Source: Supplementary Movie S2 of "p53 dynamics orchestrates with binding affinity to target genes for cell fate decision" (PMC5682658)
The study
The authors treat human MCF7 breast cancer cells with different doses and durations of the DNA-damaging drug doxorubicin, follow p53 protein levels in single living cells, and relate them to each cell's fate.

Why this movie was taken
It shows the lowest dose in the set, 0.01 µM doxorubicin. A clonal MCF7 line expresses p53 fused to the fluorescent protein Venus; brightness, shown in grey, reports p53 level, measured in the nucleus. Confocal time-lapse, 488 nm laser, 20x objective, one image every 30 min for 88 h. Single fluorescence panel, apparently a cropped field, without printed clock or scale bar. A coloured strip at the left edge is not explained.

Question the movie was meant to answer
How does the p53-Venus level in individual cells behave over time at this dose, and what becomes of the cells?

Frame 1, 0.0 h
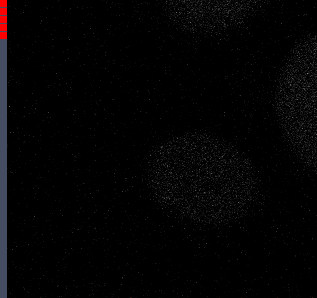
These MCF7 breast cancer cells carry wild-type p53, a transcription factor whose abundance is set mainly by how fast it is destroyed. In unstressed cells, MDM2 ubiquitinates p53 and sends it to the proteasome, giving it a half-life of well under an hour. Doxorubicin intercalates into DNA and traps topoisomerase II on cut DNA; the resulting double-strand breaks activate ATM and Chk2, which loosen MDM2's hold on p53. p53 then induces p21, which arrests the cycle, as well as death genes and MDM2 itself. In other work this delayed negative feedback produces p53 pulses about 5.5 h apart on average (PMC11965341). The experiment asks whether the few breaks expected at 0.01 µM produce pulses, a sustained rise or little response, and whether cells then divide, arrest or die.

At the start p53 is so low that no nucleus stands out: one complete, smooth oval and parts of two other cells are only slightly brighter than a nearly dark background, and the oval's middle is no brighter than its outer part. The oval could be a nucleus or a whole cell body glowing weakly with cytoplasmic p53-Venus or autofluorescence. MDM2 is probably keeping p53 turnover fast. A single frame cannot exclude a cell caught between pulses, which also occur spontaneously in proliferating cells (PMC3906995).

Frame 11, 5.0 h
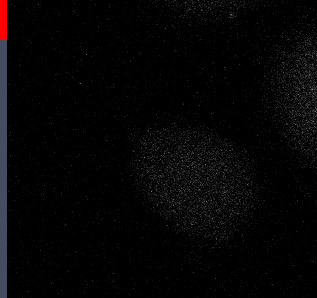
The cell is beginning to accumulate p53 in its middle, where its nucleus must lie: the p53-Venus signal there roughly doubles over five hours, climbing steadily rather than in a burst. The surrounding part gains less, so a nuclear excess over cytoplasm builds up where there was none at 0.0 h. Slower MDM2-driven destruction, from a small break load or from a spontaneous pulse, would do this. The side neighbour also brightens during the first two hours, so settling focus probably adds to the early part of the gain.

The oval is the cell body, not the nucleus. At 0.5 to 1.0 h it sends out several faint, blunt extensions, as a spreading cell does with its cytoplasm, and one still projects at 2.5 h. The oval broadens over the same time, by roughly a third in area within the first hour or two, so the cell is flattening onto the dish, perhaps after a recent division or handling, rather than growing through S phase. Its faint cytoplasm, probably in part autofluorescent, hides the edge of a nucleus that is still only slightly brighter. No division or death is visible.

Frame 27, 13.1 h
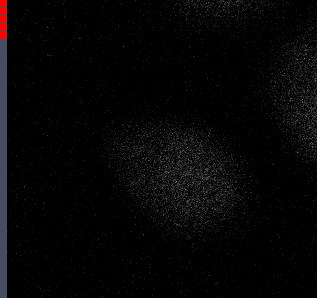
The cell completes a first p53 pulse and is well into a second rise. Nuclear p53-Venus climbs to a peak at about 8.0 h, roughly 1.7 times its level at 5.0 h, then falls back by 10.1 h, stays low to about 12 h and is close to the first peak again by 13.1 h. This is the course expected when p53 induces MDM2 after a delay and is then destroyed by it, and when remaining damage signalling lets p53 rise again.

The brightening is confined to a rounded region about half the width of the cell, set off-centre toward the side neighbour, while the rest of the oval keeps a nearly constant faint signal. That contrast identifies the rounded region as the nucleus and the dim surround as cytoplasm. It also argues against focus drift or lamp changes, which should alter both. A few drug-induced or replication-associated breaks could drive the pulse, but proliferating cells also pulse spontaneously. The side neighbour shows no matching rise; since its visible part may not include its nucleus, that says little about its p53. No division or death is visible.

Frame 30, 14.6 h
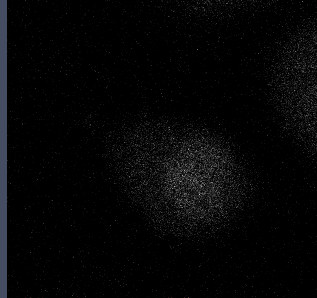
The cell drives its second p53 pulse to a peak: over 1.5 h nuclear p53-Venus rises by about half again, to roughly 2.5 times its level between pulses. MDM2-driven destruction must be well below synthesis at this point. The rise follows the 8.0 h peak by about 6.5 h, slightly longer than the average p53 period reported elsewhere but within normal cell-to-cell variation.

The uneven look is the contrast between a p53-rich nucleus and p53-poor cytoplasm. The rounded bright region spans about half the cell's width and lies toward the side neighbour, while the dimmer shoulder on the other side holds its level. Redistribution within one compartment should drain the shoulder, and a focus change should brighten it too, so new accumulation in the nucleus fits better. Smooth nuclear brightness and an unchanged cell outline give no sign of rounding for mitosis. The side neighbour shows no matching rise, as expected if individual cells pulse out of step, though its nucleus may be out of view.

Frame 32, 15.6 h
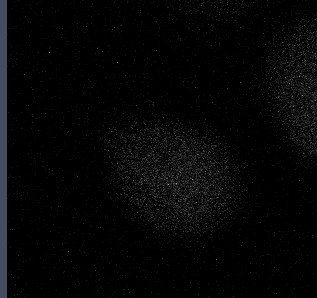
The cell is rapidly clearing p53 from its nucleus, on the falling side of its second pulse. Nuclear p53-Venus drops from its 14.6 h peak by nearly 40% within an hour, while the cytoplasm keeps its faint, steady signal, so the nuclear outline fades back into the cell body. MDM2 induced by the preceding rise is the likely agent, and a protein with a half-life of well under an hour can be lost this fast once its stabilisation ends.

The p53 does not appear to move into the cytoplasm, since that zone gains almost nothing; destruction therefore fits better than export. The cell body keeps its size and smooth outline, with no condensed chromosomes or daughter cells, so this is a pulse ending in interphase rather than a mitosis. The side neighbour stays about as bright as before, which again argues against dimming of the whole field.

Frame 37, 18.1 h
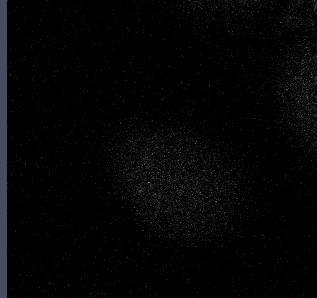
The cell returns to its low p53 state between pulses. Nuclear p53-Venus falls further until about 17 h and then levels off only slightly above the cytoplasm, so the nucleus can hardly be told apart inside the faint oval of the cell body. From peak to trough the second pulse has taken about 2 to 3 h to clear, as expected of MDM2-driven decay. The cytoplasm dims only a little, and the side neighbour fades somewhat while sliding partly out of view, so a small focus contribution is possible but cannot explain the much larger nuclear loss. The cell stays smooth and spread.

A small, grainy fluorescent body appears beyond the side neighbour at 17.1 h and is fainter and more diffuse by 18.1 h. It is less than half as wide as the followed nucleus, which makes a re-expanding daughter nucleus unlikely. A piece of a dying cell, drifting debris or the tip of another cell is more plausible; its parent cell is not in view.

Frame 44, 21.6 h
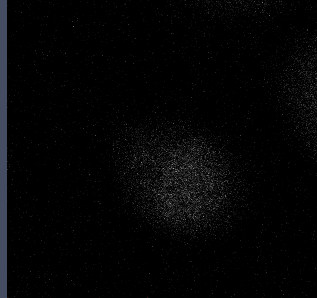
The cell raises a third p53 pulse. Nuclear p53-Venus is at its lowest at about 18.6 to 19.1 h, then more than doubles by 21.6 h, which falls about 7 h after the second peak. The repeat at a similar interval is what a delayed MDM2-p53 loop would produce while some damage signal persists, or while the cycling cell keeps making occasional breaks. As before, the gain is limited to the rounded nucleus and the surrounding cytoplasm stays level, so tilting or a focus change is not needed to explain it. The nucleus now lies slightly more centrally in the cell body. No chromosome condensation or division is visible.

The side neighbour does not brighten with this rise and continues to slide toward the edge; only the outer part of that cell is seen, so its own p53 cannot be judged. The grainy body beyond it returns at 18.6 to 19.6 h as more than one piece and is out of view by 20.1 h, which fits debris or cell fragments moving through better than a daughter cell settling down.

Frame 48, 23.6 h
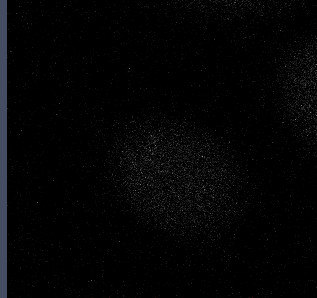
The cell ends its third pulse as it ended the second. Nuclear p53-Venus holds its high level until about 22.1 h and then falls by more than half by 23.6 h, with the steepest loss between 22.6 and 23.1 h. That is the delay and speed expected when p53-induced MDM2 catches up and destroys p53, whose half-life is then short. The nucleus fades until it merges with the cell body.

The cytoplasm changes little, gaining slightly at first and then returning, so the lost p53 does not accumulate there, although a small amount of export before destruction cannot be excluded. The visible edge of the side neighbour holds nearly the same brightness while the nuclear signal collapses, which argues against dimming of the whole field. The cell body keeps a smooth outline, without condensed chromosomes or daughters, so the cell has passed through three pulses in interphase.

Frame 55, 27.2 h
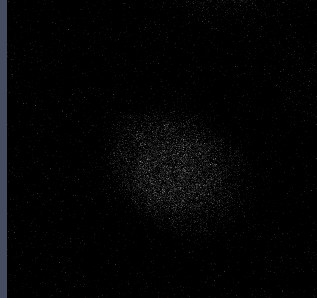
The cell starts a fourth p53 pulse. Nuclear p53-Venus rests at its lowest level until about 25.1 h and has nearly doubled by 27.2 h, with the climb still steepening, so p53 destruction has again fallen below synthesis. The cytoplasm stays almost level, so the rounded nucleus emerges once more from the faint cell body. The rise begins at the interval expected from the earlier pulses, about 7 h after the previous one began. The MDM2 feedback therefore seems to reset fully between pulses, and whatever triggers it is still present more than a day after the start.

The side neighbour, which had been fading and sliding toward the edge, vanishes between 24.1 and 24.6 h and does not return. Loss of p53 alone would leave the faint cell-body signal, which disappears too, and the followed cell barely shifts. The neighbour therefore probably moved, detached or rounded up out of view; no chromosomes, daughters or fragments are visible to settle its fate.

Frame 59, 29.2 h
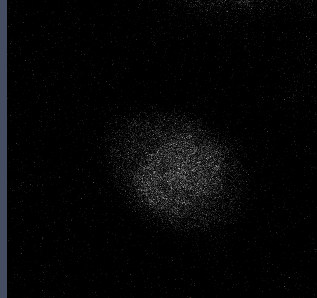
The cell reaches the top of its fourth and strongest p53 pulse. Nuclear p53-Venus doubles again between 27.2 and 29.2 h, ending at about four times the level seen at 25.1 h. Pulse height thus varies more than pulse timing, since this peak comes about 7 h after the third. That is typical of p53 oscillations, whose amplitudes vary more than their periods in earlier measurements and models (PMC3218058). A slightly larger break load, or MDM2 recovering more slowly, could give a taller pulse; neither is reported here.

The nucleus now has its clearest outline, a rounded disc a little over half the cell's width, and from 28.2 h it shows a faint darker patch that may be a nucleolus, where p53 is usually sparse. The cytoplasm also brightens slightly at the peak, from stray nuclear light, some cytoplasmic p53 or a small focus change, since the cell at the field edge gains a little too. The nuclear gain is many times larger, so focus is not its main cause. The cell remains in interphase.

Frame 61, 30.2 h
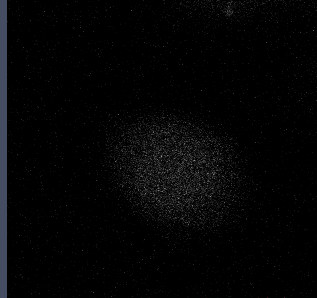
The cell shuts off its fourth pulse. Nuclear p53-Venus loses about 40% of its brightness in one hour, and roughly 70% of its excess over the levels between pulses, so p53 is being removed with a half-life of about half an hour. That matches the fast MDM2-driven turnover known for p53 once its stabilisation ends. A rise over about 4 h and a quick fall are what delayed feedback should give: p53 must first build up MDM2, which then acts at once.

The nucleus loses its crisp edge and the darker patch within it because its contrast with the cytoplasm shrinks; it is still brighter than the surrounding zone, which dims only slightly. Little p53 therefore seems to be exported and kept in the cytoplasm. A small grainy spot beside the cell at the field edge becomes distinct as this nucleus dims, which argues against a loss of focus across the field. No division or death is visible.

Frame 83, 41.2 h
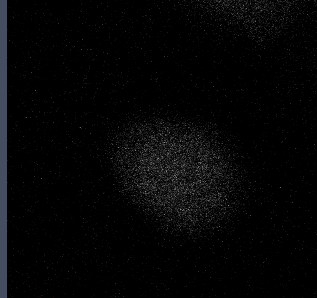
The cell carries on pulsing, with lower amplitude. After the 29.2 h peak, nuclear p53-Venus drops to a low by about 31 to 32 h, rises to a fifth peak at about 36.2 h, falls by 37.7 h and is at a sixth high at 41.2 h. The last two peaks follow intervals of about 7 and 5 h and reach only about 1.5 to 1.8 times the lows before them, compared with fourfold for the fourth pulse. The lows also lie higher than before, so p53 is no longer cleared so fully between pulses. A weaker damage signal, or feedback drifting out of its sharp on-off regime, could do this.

The p53-rich nucleus now takes up much of the middle of the cell, with a softer edge against the dim cytoplasm. The cell at the field edge moves further into view and looks brighter at 41.2 h, so focus may add slightly to the latest rise.

The cell has not visibly divided in 41 h, longer than a typical MCF7 cycle of roughly 24 to 36 h. In other cell lines, p53 pulsing after mild damage mostly accompanies cell-cycle arrest (PMC3702437), so p21 may be holding this cell, though slow cycling is possible. It shows no sign of death.

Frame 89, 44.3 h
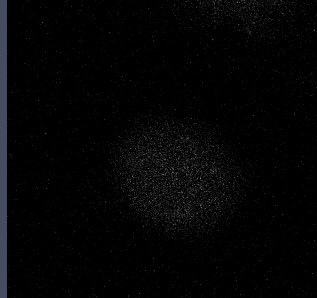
The cell is on the falling side of its sixth p53 pulse. Nuclear p53-Venus stays near its high until about 42.3 h and then declines steadily to 44.3 h, losing about 40% of its brightness, so 41.2 h was the top of the rise. The cytoplasm dims much less, which points to destruction of nuclear p53, as expected if MDM2 induced by the preceding rise is clearing it.

This decline, spread over about 2 to 3 h, is gentler than the one after 29.2 h, in keeping with the smaller pulse. The cell at the field edge dims slightly over the same interval, so focus may contribute a little. The cell body becomes somewhat rounder by 44.3 h but keeps a similar size and smooth outline, with no condensation, division or fragmentation, so the cell remains in interphase.

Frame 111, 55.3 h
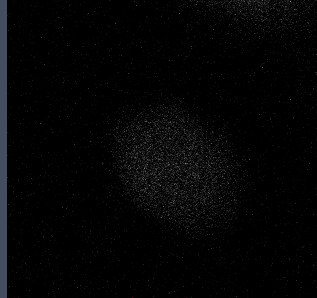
The cell stops making large p53 pulses. For 11 hours nuclear p53-Venus stays close to the level reached at 44.3 h, with only a small swell near 48.8 h, whereas the earlier interval of about 7 h would have placed one or two clear pulses here. The nucleus stays modestly brighter than the cytoplasm, so p53 is not absent: synthesis and MDM2-driven destruction are now nearly balanced, slightly above the lowest levels seen between the earlier pulses.

The simplest reading is that the damage signal has fallen too low to trigger the feedback loop. In irradiated MCF7 cells, some cells stop pulsing once their breaks are repaired, while others go on for a time (PMC3906995). Repair, drug loss or adaptation of the loop could each explain it here, and no break marker is shown.

The cell lengthens gently from nearly round to oval as it spreads or turns. The cell at the field edge also keeps a weak signal. With no daughters or fragments seen by 55 h, the followed cell has probably slowed or left its cycle, though neither p21 nor cell-cycle state is reported.

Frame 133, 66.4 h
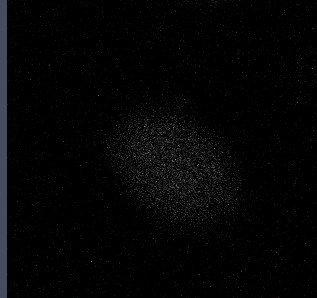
The cell keeps its p53 low, with slow, shallow swells in place of the earlier pulses. Nuclear p53-Venus drifts up from about 56 h, stays highest between about 61 and 64 h, at roughly 1.3 times its level at 55.3 h, and is back down by 66.4 h. This exceeds the frame-to-frame noise but is a small fraction of most early pulses. The cytoplasm changes little, so weak nuclear p53 fluctuation is plausible, with slight changes in focus or nuclear thickness as alternatives. The large pulses have now been absent for some 22 hours, so the breaks left at this dose are probably too few to fire the feedback loop fully.

The cell body remains one smooth oval, with no division or fragmentation seen by 66 h. The cell seems viable but slowed or arrested; p21 can hold an arrest without high p53, though this remains a guess here. The edge neighbour is briefly lost near 56.8 h, returns as a thin strip and is nearly gone by 66.4 h, probably through small movements, so its fate is unknown.

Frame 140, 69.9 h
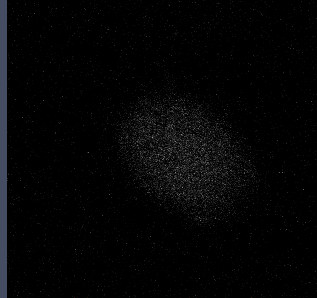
The cell lets nuclear p53 rise a little. p53-Venus climbs in small, uneven steps from 66.4 h and is highest at 69.9 h, at about 1.3 times its starting level, while the cytoplasm gains less. MDM2-driven destruction may be slipping slightly behind synthesis, as in a very weak pulse, and the timing, about 7 h after the previous swell, would suit residual activity of the feedback loop. A small focus change or a thicker nucleus could give part of the same gain, and the level is still below all but the smallest of the early peaks.

The cell drifts slightly while keeping its size, tilt and smooth outline, as expected for an attached, living interphase cell. Without condensation, division or fragmentation, it still looks viable and slowed or arrested rather than dying. The edge neighbour is no longer distinguishable, so any late p53 change now rests on one cell, with no second cell to check for focus drift.

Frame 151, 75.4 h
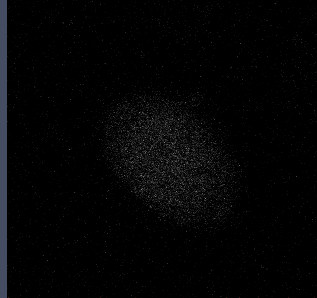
The cell reverses its small p53 rise, so 69.9 h was the top of a weak swell. Nuclear p53-Venus falls back by about 72 h and then stays low, with at most a slight recovery by 75.4 h, while the cytoplasm keeps its level. A rise and fall over about 6 h has the timing of a p53 pulse but a far smaller size, so the feedback loop may still be stirring without being fully triggered. With one cell and no focus control, this remains tentative. Any remaining breaks are probably too few to loosen MDM2's hold on p53 for long.

The cell shifts slightly but keeps its size and smooth outline, again favouring a viable, slowed or arrested cell over one dividing or dying. A very faint, small projection recurs beside one end of the cell from 70.9 h. Because it lies outside the cell body's edge, it is more likely a short protrusion of cytoplasm than a nuclear bleb or micronucleus, and it is no evidence of breakup.

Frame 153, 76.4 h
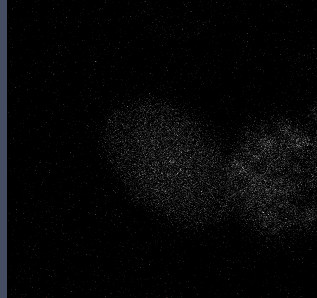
A second body with weak fluorescence arrives against the followed cell, which itself keeps nuclear p53 low, close to its balance between synthesis and MDM2-driven destruction. The space beside the cell is empty at 75.9 h, yet 30 min later holds a patchy mass nearly as large as the whole cell and clearly wider than its nucleus, with brighter clumps and darker gaps. New p53 in a cell already sitting there would more likely appear gradually and fill a smooth, rounded nucleus. An attached MCF7 cell would also rarely crawl a cell width so quickly. The newcomer is therefore probably a loose, rounded or dying cell, or a large piece of debris, that drifted in, its signal partly autofluorescence. A mitotic cell with dispersed p53 is possible, but no chromosomes are resolved.

The followed cell barely shifts and keeps its smooth outline, so the mass is not a daughter or fragment of it. Even if the newcomer is dying, its origin and p53 history are unknown, so its death could not be tied to p53 dynamics here.

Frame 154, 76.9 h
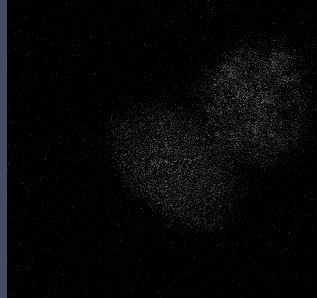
The newcomer is travelling past the followed cell rather than settling beside it, and moves about half a cell length in 30 min. It is now wholly in view as one rounded body nearly as large as the followed cell and about one and a half times as wide as its nucleus, still patchy but not broken apart. Its size makes a single intact nucleus unlikely; a whole rounded cell, alive or dying, with signal spread unevenly through its cytoplasm fits better. Such speed is high for a crawling MCF7 cell, so it is probably loosely attached and pushed along by medium flow or neighbours. Its brightness is no higher than that of the followed cell's low-p53 nucleus, so it gives no sign of a p53 pulse.

The followed cell shifts slightly and its far end looks a little fainter and cut back, perhaps from a small tilt as the newcomer presses past. Its nuclear p53 otherwise stays low and steady, and it remains in interphase without dividing or fragmenting.

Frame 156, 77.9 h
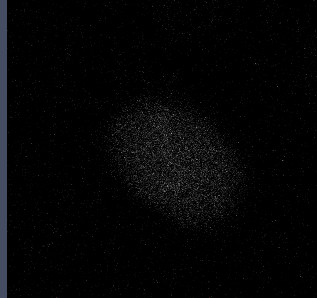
The newcomer leaves the followed cell as abruptly as it came: its fluorescence is gone by 77.4 h and has not returned at 77.9 h, so it was beside this cell for less than 1.5 h. Even fast MDM2-driven destruction should leave some p53-Venus after 30 min, and the followed cell keeps its signal, so a focus loss across the field is unlikely. Because the body was already travelling, it probably moved out of view or lifted out of focus. This again favours a loosely attached or dying cell over a spread, crawling neighbour; nothing shows its death or division.

The followed cell appears unaffected. Its nuclear p53 remains low and steady, and the faint far end is restored in a slightly broader oval, consistent with a brief tilt or deformation of the cell rather than local p53 loss. It is still in interphase, without a large pulse, division or fragmentation.

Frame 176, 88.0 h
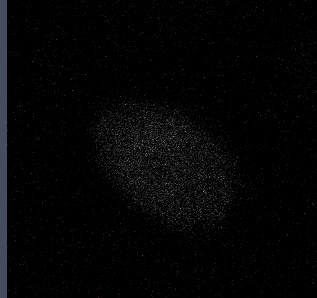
The cell ends the movie with nuclear p53 low and close to balanced between synthesis and MDM2-driven destruction. For these last 10 hours, longer than one of its earlier pulse intervals, p53-Venus varies by only a few per cent around a steady level. Since 44.3 h no pulse of the early size has appeared, only shallow swells, so the six pulses of the first 44 h form a distinct early phase followed by a plateau. Fewer breaks after repair, loss of drug or an adapted feedback loop could end such a phase; damage itself is not reported here.

The brightest region, probably the nucleus, shifts toward one end of the cell after about 79 h without gaining p53. The cell creeps slowly sideways and keeps its tilt and smooth outline, as expected of an attached, living interphase cell. A division would have left two smaller cells, so the cell has probably survived 88 h without dividing. Arrest through p21, induced during the early pulses, remains a guess, because slow cycling would look the same. The newcomer does not reappear, so this outcome rests on one cell, without an untreated control.

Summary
P53 abundance reflects synthesis against MDM2-driven destruction. Doxorubicin-induced breaks can slow that destruction through ATM and Chk2, and p53 then induces MDM2, which lowers p53 again. This delayed feedback produces pulses, and the one MCF7 cell followed throughout shows them. The faint oval is its cell body; the nucleus, about half as wide, stands out inside it only when p53 is high. Nuclear p53-Venus peaks at about 8.0, 14.6, 22, 29.2, 36.2 and 41.2 h, on average 6.6 h apart, each time about 1.5 to 4 times the lows between, while the cytoplasm stays nearly level. Focus or shape change alone would not do this. The 29.2 h pulse is the strongest and loses about 70% of its excess within an hour, as fast MDM2-driven turnover predicts; the last two pulses are lower. After 44.3 h only shallow swells remain, near 63 and 70 h, on a low plateau. The cell stays in interphase, without visible division, condensation or fragmentation. p21 could be holding an arrest, but neither p21 nor cell-cycle state is reported. One neighbour disappears by 24.6 h, the edge cell is lost by about 69 h, and a rounded, patchy body passes at 76.4 to 76.9 h; their fates are unknown.

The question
Largely answered for one cell. p53 behaves as a single early series of six pulses, lasting about 44 h, followed by a low plateau with no sustained accumulation. The frames from 13.1 to 15.6, 20.1 to 23.6 and 25.1 to 30.2 h show the pulses best; those from 44.3 to 88.0 h show the plateau. This agrees with the authors' caption, which describes single-phase pulses. The 0.1 µM movie differs: pulsing continues past 70 h, and near 81 h its cell abruptly becomes a compact, bright, round body, as does the cell in the 10 µM movie near 24 h. A file swap is therefore unlikely. The followed cell never does this and is still spread and apparently undivided at 88.0 h, which suggests survival with a slowed or arrested cycle, though arrest itself is not shown. One cell cannot represent the population. Without an untreated control its pulses cannot be assigned to 0.01 µM doxorubicin, because proliferating cells also pulse spontaneously (PMC3906995).

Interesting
The large pulses stop after about 44 h. Break repair, drug loss or adaptation of the feedback could quiet the cell; in irradiated MCF7 cells some stop pulsing once breaks are repaired, while others continue (PMC3906995). Confidence that the pulses stop is high, in their cause low. A 53BP1 break reporter in the same cells, drug washout and untreated cells would test this.

Pulse timing is steadier than pulse height: intervals are about 5 to 7.5 h, but peak-to-low ratios run from about 1.5 to 4. Varying break number or MDM2 level could set the height. Confidence in the difference is moderate, as focus affects height more than timing. An MDM2 reporter with a constant nuclear marker would help.

Shallow swells near 63 and 70 h keep roughly the earlier spacing. The loop may still be weakly active below its trigger, or slow shape and focus changes may mimic it. Their rhythm is barely distinguishable from slow random drift, so confidence is low. Confocal stacks of many cells would separate these.

